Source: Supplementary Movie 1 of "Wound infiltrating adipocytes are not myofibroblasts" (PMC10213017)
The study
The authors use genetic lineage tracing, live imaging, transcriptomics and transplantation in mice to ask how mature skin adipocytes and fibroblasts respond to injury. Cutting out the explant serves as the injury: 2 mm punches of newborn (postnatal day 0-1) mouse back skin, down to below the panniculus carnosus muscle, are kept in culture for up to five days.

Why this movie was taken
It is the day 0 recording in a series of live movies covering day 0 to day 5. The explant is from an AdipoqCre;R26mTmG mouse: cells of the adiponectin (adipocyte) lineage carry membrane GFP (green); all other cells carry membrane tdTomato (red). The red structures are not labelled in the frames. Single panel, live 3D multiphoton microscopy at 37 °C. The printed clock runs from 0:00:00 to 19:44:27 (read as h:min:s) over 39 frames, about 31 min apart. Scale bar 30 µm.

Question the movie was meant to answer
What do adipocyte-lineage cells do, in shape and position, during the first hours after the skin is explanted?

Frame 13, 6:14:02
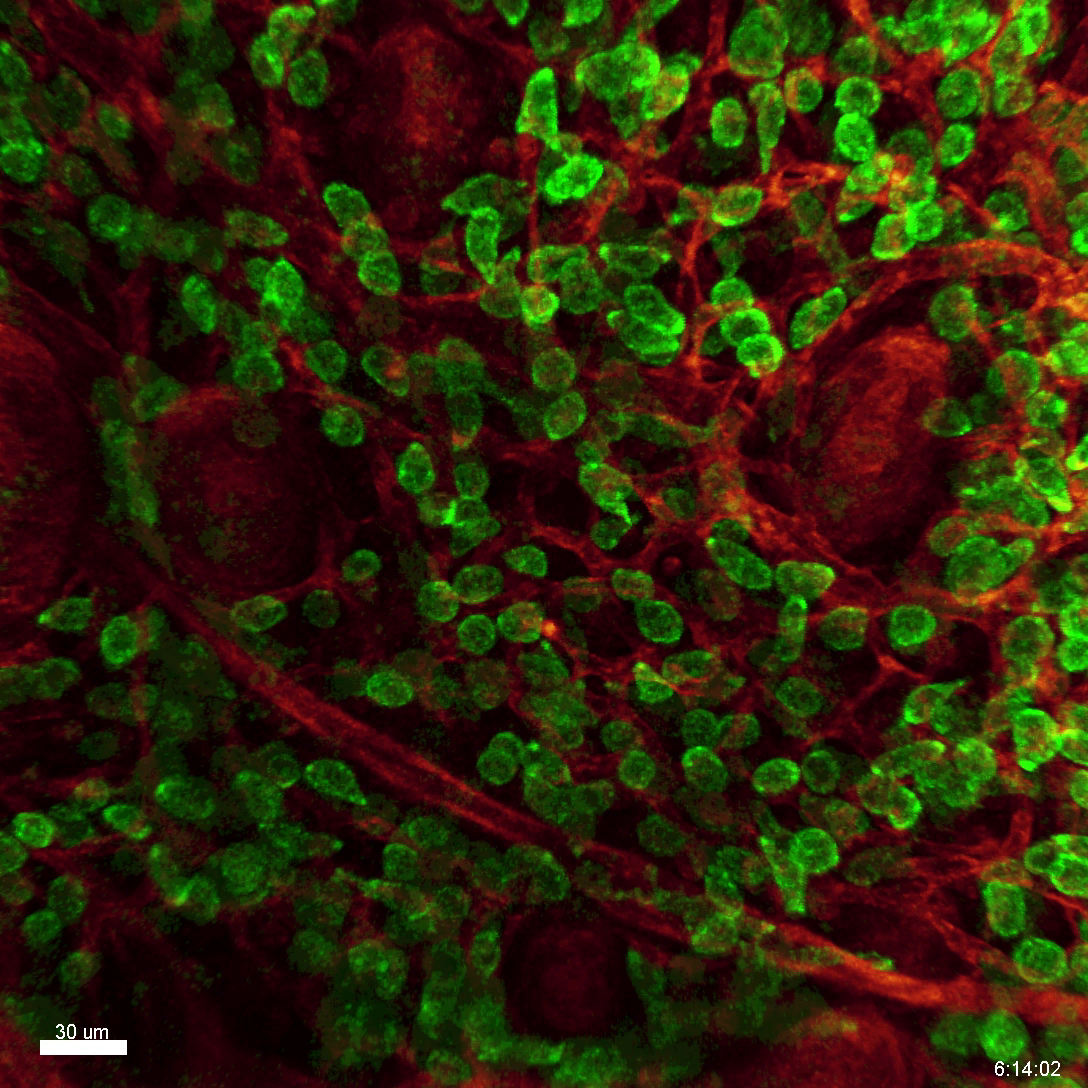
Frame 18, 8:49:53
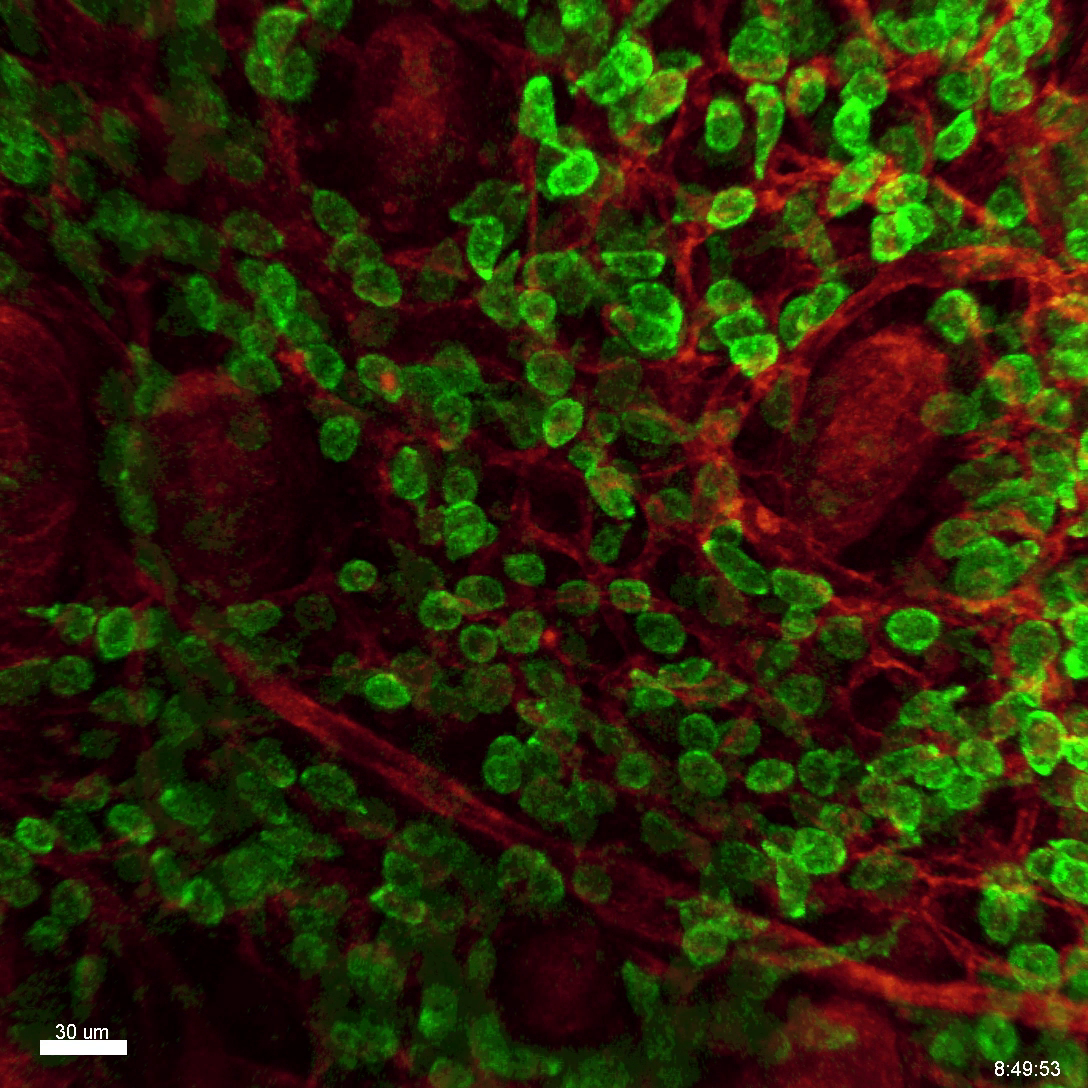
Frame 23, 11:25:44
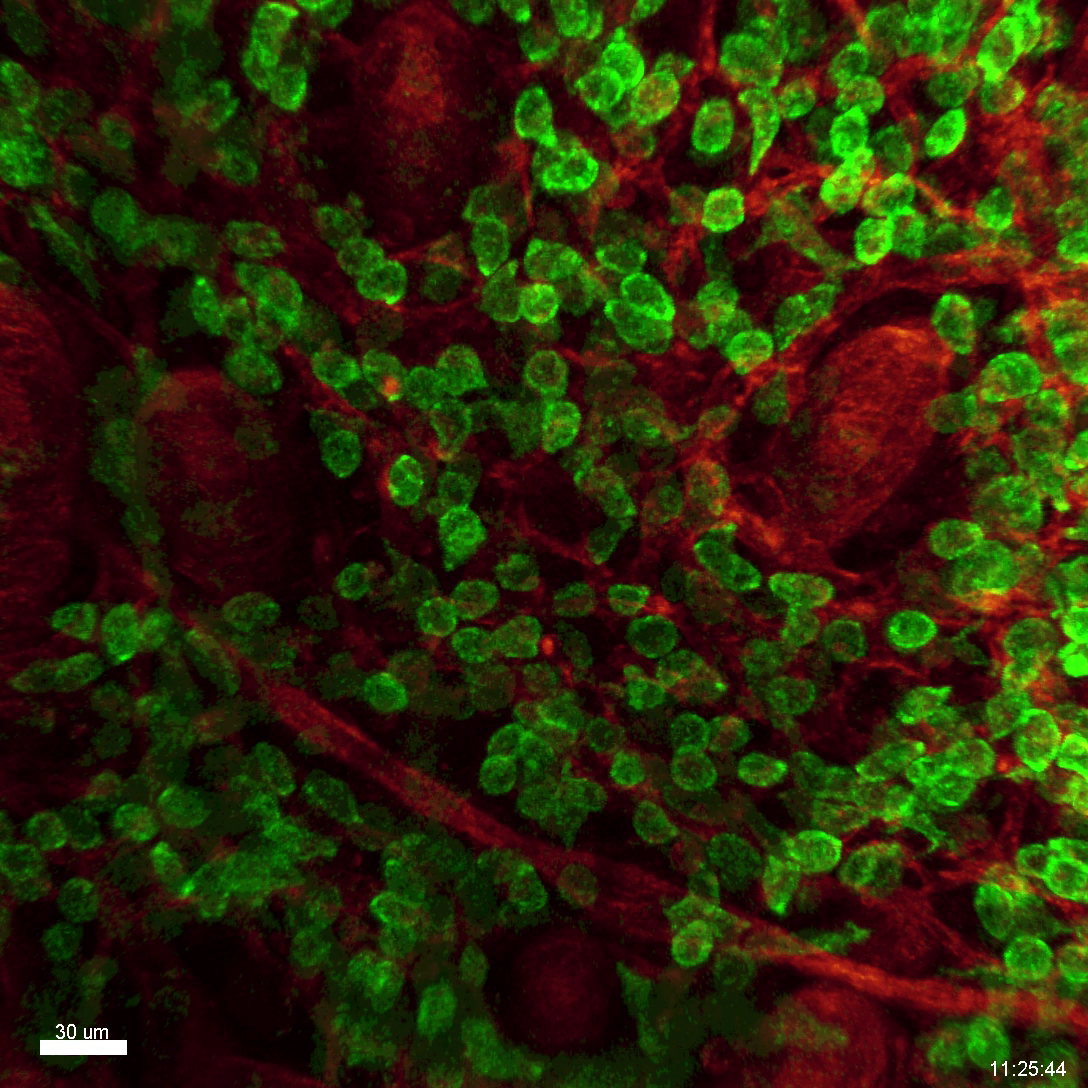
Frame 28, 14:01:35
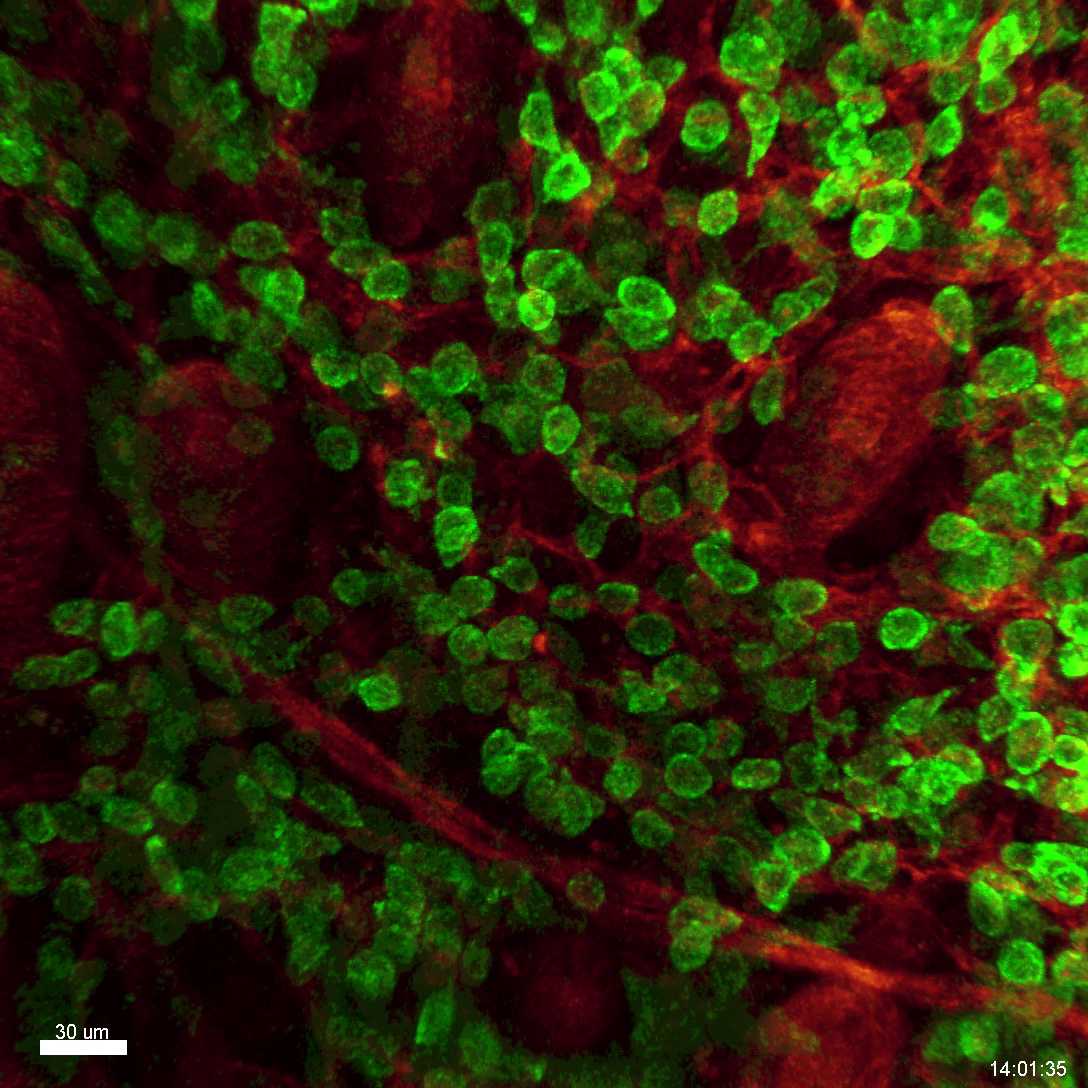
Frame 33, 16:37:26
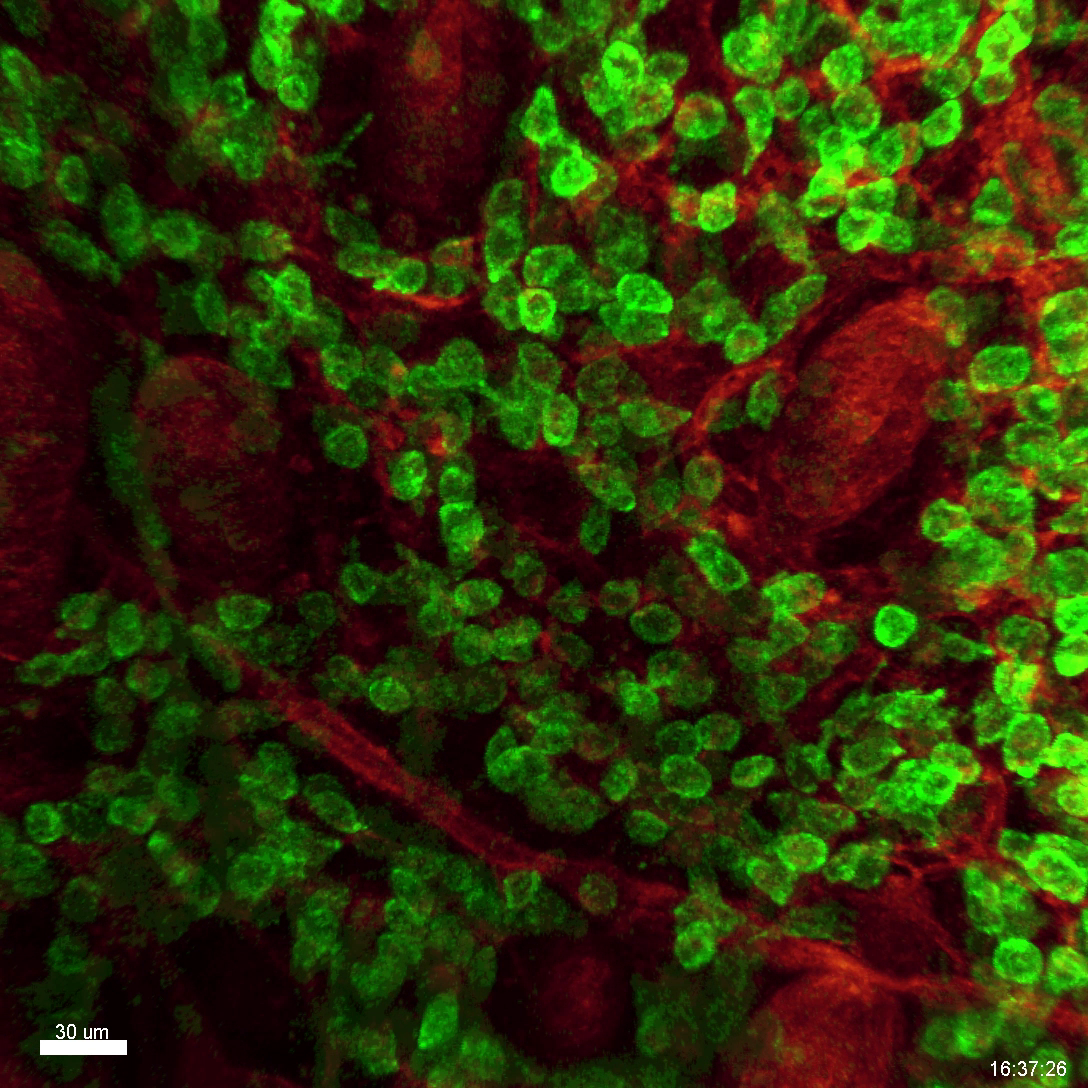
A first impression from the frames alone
The fine non-adipocyte network disappears while the adipocyte lineage stays intact. Seen: thin branching tdTomato strands link the GFP cells in the first hours, break into short pieces by about 11-14 h, and are mostly haze by 16.5 h. GFP outlines and follicle texture stay readable nearby. Established: explants have no blood flow, and unperfused capillaries can regress. Inference: capillaries or stromal processes regress or retract before most adipocyte-lineage cells change shape, so lost contact or support could be one local cue for the later protrusions. Alternatives are tdTomato bleaching, a depth shift, or masking by brighter GFP.

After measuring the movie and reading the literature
Vessel-like mesh around skin fat cells fades
In one piece of newborn mouse skin kept in a dish, a capillary-like red mesh lost much of its contrast around 29 of 32 central fat-lineage cells within about 17 hours, while those cells stayed in place with little overall change in shape.

The decisive tests cannot be run here: there is no endothelial label, death dye, raw z-stack or unimaged explant. What the red mesh is, and why it is lost, remain inferred. That it fades is measured.

Dermal fat-lineage cells in this newborn skin explant sit inside a fine red honeycomb. It is sharp at 1.5 to 6 h, broken by 9-11 h and mostly haze by 16.5 h. I followed GFP cells one by one and measured the red strands around each. In the central area, strand contrast fell below three quarters of its frame 8 value around 20 of 32 cells by frame 18, 27 by frame 23 and 29 by frame 33. It fell more than the cell's own GFP edge in 30 or 31 of 32. Closed meshes dropped from 8-14 per frame to 0-2. GFP-poor pixels show the same fall, and the follicle does not.

Some measurements cut the other way. By frame 33 only 17 of 32 cells kept a sharp GFP edge, so part of the late haze is optical or crowding. After correction for local red brightness, 13 of 32 cells passed at frame 23 and 23 of 32 at frame 33, so some of the early fall is dimming. Mesh persists at the upper right. The network is strongly degraded, not gone everywhere.

Closed polygons and double-edged strands suggest capillaries. One large tube survives while its two edges merge, compatible with lumen collapse. Breakdown of an unperfused capillary bed is the best reading. Red stromal cells filling the gaps, a partial depth change and photodamage remain possible.

No other opened movie covers day 0 (0 of 5). A day 1 explant keeps sparse remnants; later ones show no honeycomb. The paper's Fig. 4a shows a branching tdTomato and αSMA network at day 0 and none in the day 4 insets; Fig. 2c shows the same haze developing. The text found does not comment, beyond saying explants lack blood supply. Supplementary Figs 2-4 add nothing on vessels.

The proposed cue for adipocyte protrusions is not supported. Cell count and aspect ratio hardly changed, although low-solidity outlines rose from 0.41 to 0.51, and strand loss did not track GFP cover change across 81 tiles. The paper puts the first protrusions at about twenty minutes, before the loss.

Vessel loss without flow is expected. What is left as new is its timing over hours, in one explant, in a widely used scar model. Human skin cultures still had CD31+ vessels at 72 h (PMC10549813), so the speed should not be generalised.

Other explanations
1. Stromal or pericyte processes retracting, or red cells moving in and filling the meshes (about 20%). FOR: late recovery of mean red and filled holes; Fig. 3 reports fibroblast movement at day 1. AGAINST: double edges and closed polygons look like vessels. Could act together with vessel breakdown.
2. Depth change, flattening or scattering as main cause (about 15%). FOR: tissue displacement, late GFP softening (15 of 32 below 0.85), upper-right sparing. AGAINST: at frame 18 red is 0.70 with GFP edge 0.99; red fell more than GFP in 31/32 cells; simulated blur lowers both equally. Needs raw stacks.
3. Bleaching as main cause (about 5%). FOR: mean red falls 20%, more at left. AGAINST: follicle red maintained; 23/32 cells still pass after correction for mean red.
4. Photodamage as the trigger of real loss: not excluded; overlaps with the best reading. AGAINST, weakly: day 4 fixed explants also lack the network.
5. GFP masking: rejected by GFP-poor pixels.

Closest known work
Nearest opened: PMC10213017 (source; passages and figures). Same movie, network visible at day 0 and gone in day 4 fixed insets; left as new: the time course over hours, its start at 5-9 h and the comparison with GFP cells.
PMC7648088 (opened, passages): same 2 mm skin-fascia explant, said to contain blood and lymph vessels; no vessel time course in the passages read.
PMC10549813 (opened, passages): human skin organ culture 72 h, CD31+ vessel area reduced by anti-VEGF-A in psoriasis plaques. Differs: human, fixed, drug effect, vessels still present in controls at 72 h, which argues against inevitable rapid loss in all skin explants.
PMC9277080 (not opened, abstract): kidney explants lack perfusion, which limits survival. PMC9547063 (not opened, abstract): some stalled brain capillaries regress. Ten searches of titles and abstracts found no film of this event; weak evidence of absence.

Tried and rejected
Strict skeleton lengths: sparse and noisy, replaced by ridge contrast, mesh counts and per-cell counts. Tube fit at frame 4: wrong slope, discarded. Regional registration disagrees between boxes, used only as evidence of deformation. Day 2-5 movies as controls: not comparable. Tile test of strand loss against GFP change: no correlation. Rounded red cells in the late haze: some present early, not counted.

